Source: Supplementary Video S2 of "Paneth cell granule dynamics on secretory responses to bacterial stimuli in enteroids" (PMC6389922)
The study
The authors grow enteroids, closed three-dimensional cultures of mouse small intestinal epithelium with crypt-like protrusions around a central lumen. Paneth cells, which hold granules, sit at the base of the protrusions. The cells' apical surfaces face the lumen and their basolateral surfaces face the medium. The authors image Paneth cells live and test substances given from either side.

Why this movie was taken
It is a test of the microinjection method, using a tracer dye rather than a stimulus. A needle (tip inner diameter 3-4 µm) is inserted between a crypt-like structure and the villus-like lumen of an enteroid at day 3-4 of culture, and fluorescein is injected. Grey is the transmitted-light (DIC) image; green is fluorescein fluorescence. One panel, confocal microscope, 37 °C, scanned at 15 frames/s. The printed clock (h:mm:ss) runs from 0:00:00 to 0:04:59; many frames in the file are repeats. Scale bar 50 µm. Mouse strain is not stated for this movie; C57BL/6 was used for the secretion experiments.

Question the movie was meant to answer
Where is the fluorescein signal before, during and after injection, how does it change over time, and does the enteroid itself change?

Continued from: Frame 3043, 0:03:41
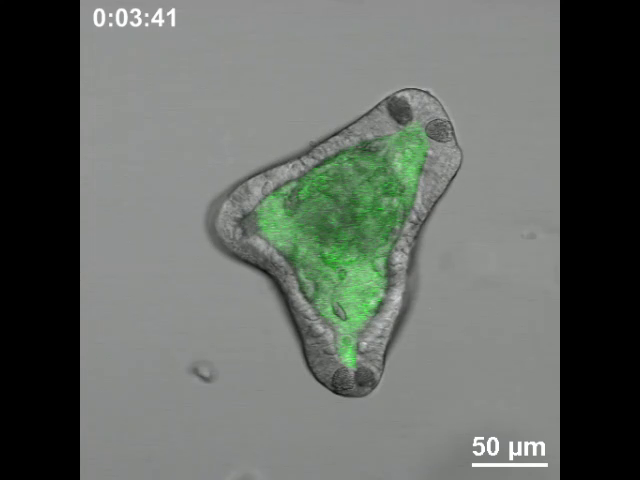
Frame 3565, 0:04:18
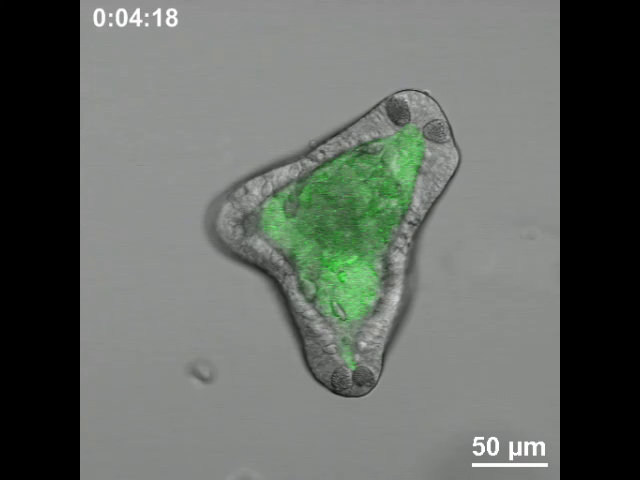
The enteroid still retains fluorescein almost two minutes after probable needle withdrawal, and most of the apparent change is again a change of depth. After another brief sweep toward the lumen's edge at 0:03:42, a deeper plane at 0:03:47 shows dye filling the needle-near crypt and the third protrusion to its bright clump. The neck there is about 46-54 µm wide, much as in a similar plane a minute earlier, so the sac has kept most of its volume.

After refocusing, the crypt channel fades and the neck lumen narrows gradually until 0:04:18. The wall looks thicker and debris outside also blurs, matching the pattern at 0:03:37, so slow focus drift toward the lumen's edge explains this best. The outer outline changes by no more than about 1-2 µm, so slight deflation cannot be excluded, but no dye appears outside or between cells.

A small round body in the neck turns from a dark-rimmed spot to a bright one. It looked just as bright at 0:03:37 and 0:03:42 and dark-rimmed in between, so this follows focus and is not evidence of dye entering a dead cell; the elongated body beside it still excludes dye.

The drift sharpens granules in all four presumed Paneth cells, which remain densely packed, so prolonged stretch and dye exposure have caused no obvious mass secretion.

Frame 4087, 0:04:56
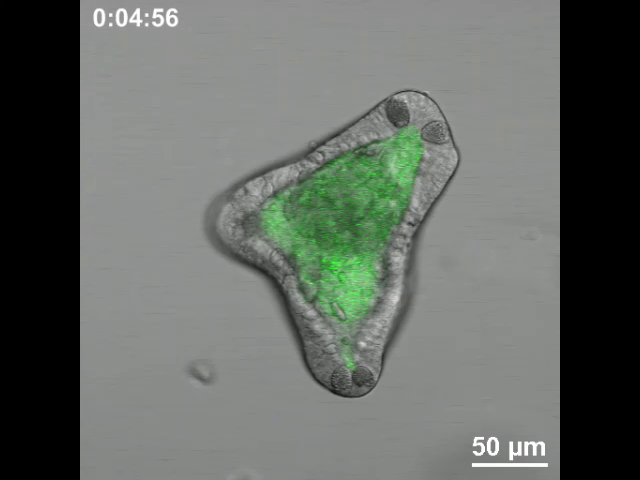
The enteroid keeps its fluorescein sealed on the apical side, with little visible change about two and a half minutes after probable needle withdrawal. Dye still ends sharply at the columnar cells' apical border, with no plume in the medium and no dye outlining the spaces between cells, so the tight junctions and closed puncture seem to hold on this timescale. In the needle-distant crypt the dye border draws in by about 1 µm, while the outer wall moves only about 0.5 µm, not much more than nearby debris. Continued focus drift could explain this, and it leaves little sign that the stretched sac is relaxing.

The signal becomes somewhat grainier, probably through bleaching or drift, though very slow seepage or uptake cannot be excluded. The shed core stays dimmer than the surrounding fluid, and the elongated body in the neck still excludes dye and stays in place, so mixing has largely stopped and no bulk flow is evident.

All four presumed Paneth cells remain dye-free and granule-packed. Injection therefore delivers solute to the apical side of their crypts without itself triggering obvious mass secretion, although losing a few granules could escape notice.

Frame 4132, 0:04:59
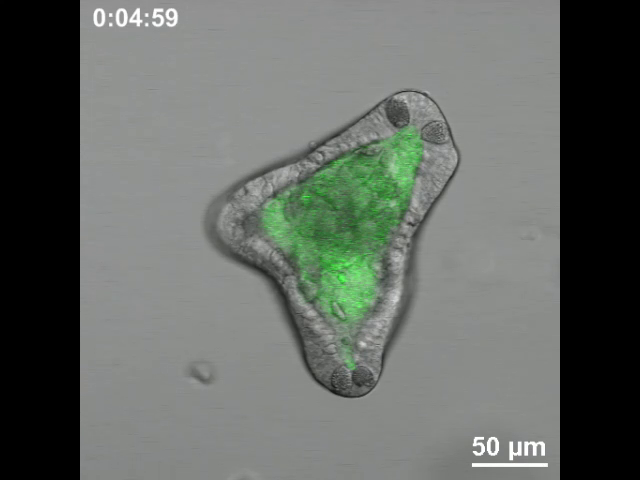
The enteroid does not visibly change over these last three seconds: fluorescein stays on the apical side, its border with the columnar cells holds, and the elongated dye-excluding body keeps its place in the neck. The grain I noted in the signal flickers from frame to frame, so it is detection noise and is not evidence of dye uptake by cells.

By the end of the movie, just over two and a half minutes after probable needle withdrawal, the epithelium has kept the dye in the central lumen and its crypt channels, with none visible between cells or in the medium. Tight junctions and the closed puncture probably maintain this separation, though slow seepage cannot be excluded. All four presumed Paneth cells remain granule-packed and dye-free. Apical delivery alone has therefore caused no obvious mass secretion, a useful baseline for testing stimuli, although the loss of a few granules could be missed.

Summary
The enteroid is a sealed sac of mouse intestinal epithelium whose junctions separate the apical, luminal side from the medium. Four presumed Paneth cells, packed with granules, sit in pairs at two crypt ends. The needle dented the wall from about 0:00:27 and probably pierced it near 0:01:03; the epithelium then settled around the shaft.

Fluorescein entered the neck beside the needle-near crypt at 0:01:25. It spread along the apical surfaces, around a packed core of probable dead cells and mucus. It was seen at the needle-near crypt base by 0:02:07 and in all three protrusions by 0:02:22. Meanwhile, at steady focus until 0:02:05, the lumen widened and the wall beside the needle thinned from about 20 to 10 µm, probably under fluid pressure.

At 0:02:23 the tissue recoiled as the needle probably came out, and the puncture closed without a visible plume. Dye then evened out, probably by diffusion, and remained luminal until 0:04:59. Most later changes were shifts in focus. The presumed Paneth cells excluded dye and stayed granule-packed.

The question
Before injection, fluorescein marks only the needle tip; the faint luminal signal is probably autofluorescence (0:00:00, 0:01:17). During injection, dye fills the neck, then the central lumen and crypt channels (0:01:25-0:02:22). Afterward it redistributes and stays inside. The clearest test is 0:02:39-0:02:45, when fluorescein is shown alone and falls to background outside the lumen as steeply at the puncture as at the far wall. The enteroid distends and its wall thins, but it stays intact: at 0:03:47 the neck is about as wide as in a similar plane at 0:02:46.

Mass Paneth secretion would probably have been seen. In the paper's carbachol movie, granule loss is obvious by 0:01:24; here the granule-filled area of the one cell that could be outlined reliably stays near 240 µm² throughout.

The movie answers clearly where dye goes, and supports apical delivery. It answers only partly how signal and shape change: focus shifts and changes in image brightness confound intensity, and focus shifts confound crypt arrival times and late wall thickness. Slow leakage or loss of a few granules could be missed.

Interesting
1. The shed core stays dimmer as fluid opens a path around it. It may act as a plug that delays and unevenly distributes stimuli to crypts. Moderately sure; focus affects the pattern. Inject tracers of several sizes with mucus and dead-cell stains, with or without mucolytic, in fast z-stacks.

2. The puncture closes within about a second as the tissue recoils, leaving a dark-edged segment that continues through some depth of the wall. Elastic recoil may seal first, with cellular repair following. Closure is fairly secure, the mechanism a guess. Image membrane and actin reporters with and without myosin inhibition, and add a second tracer to the medium to detect leakage.

3. The wall thins markedly while the outline widens only a few micrometres, yet presumed Paneth cells keep their granules. The paper's PBS-injection movie shows similar widening and thinning with granules kept, so fluid, not dye, is the likely cause. The supplement reports average volumes of 2.5 pL injected into a 54.4 pL lumen, but the dye-filled section here covers about 10,000 µm², so a slice only 10 µm thick would hold about 100 pL. This lumen is therefore probably larger than average, and the average dilution may not apply. Thinning is fairly sure; how cells accommodate it is not. Measure cell and lumen volume in 3D and count granules during graded inflation, using a cholinergic stimulus as a positive control.

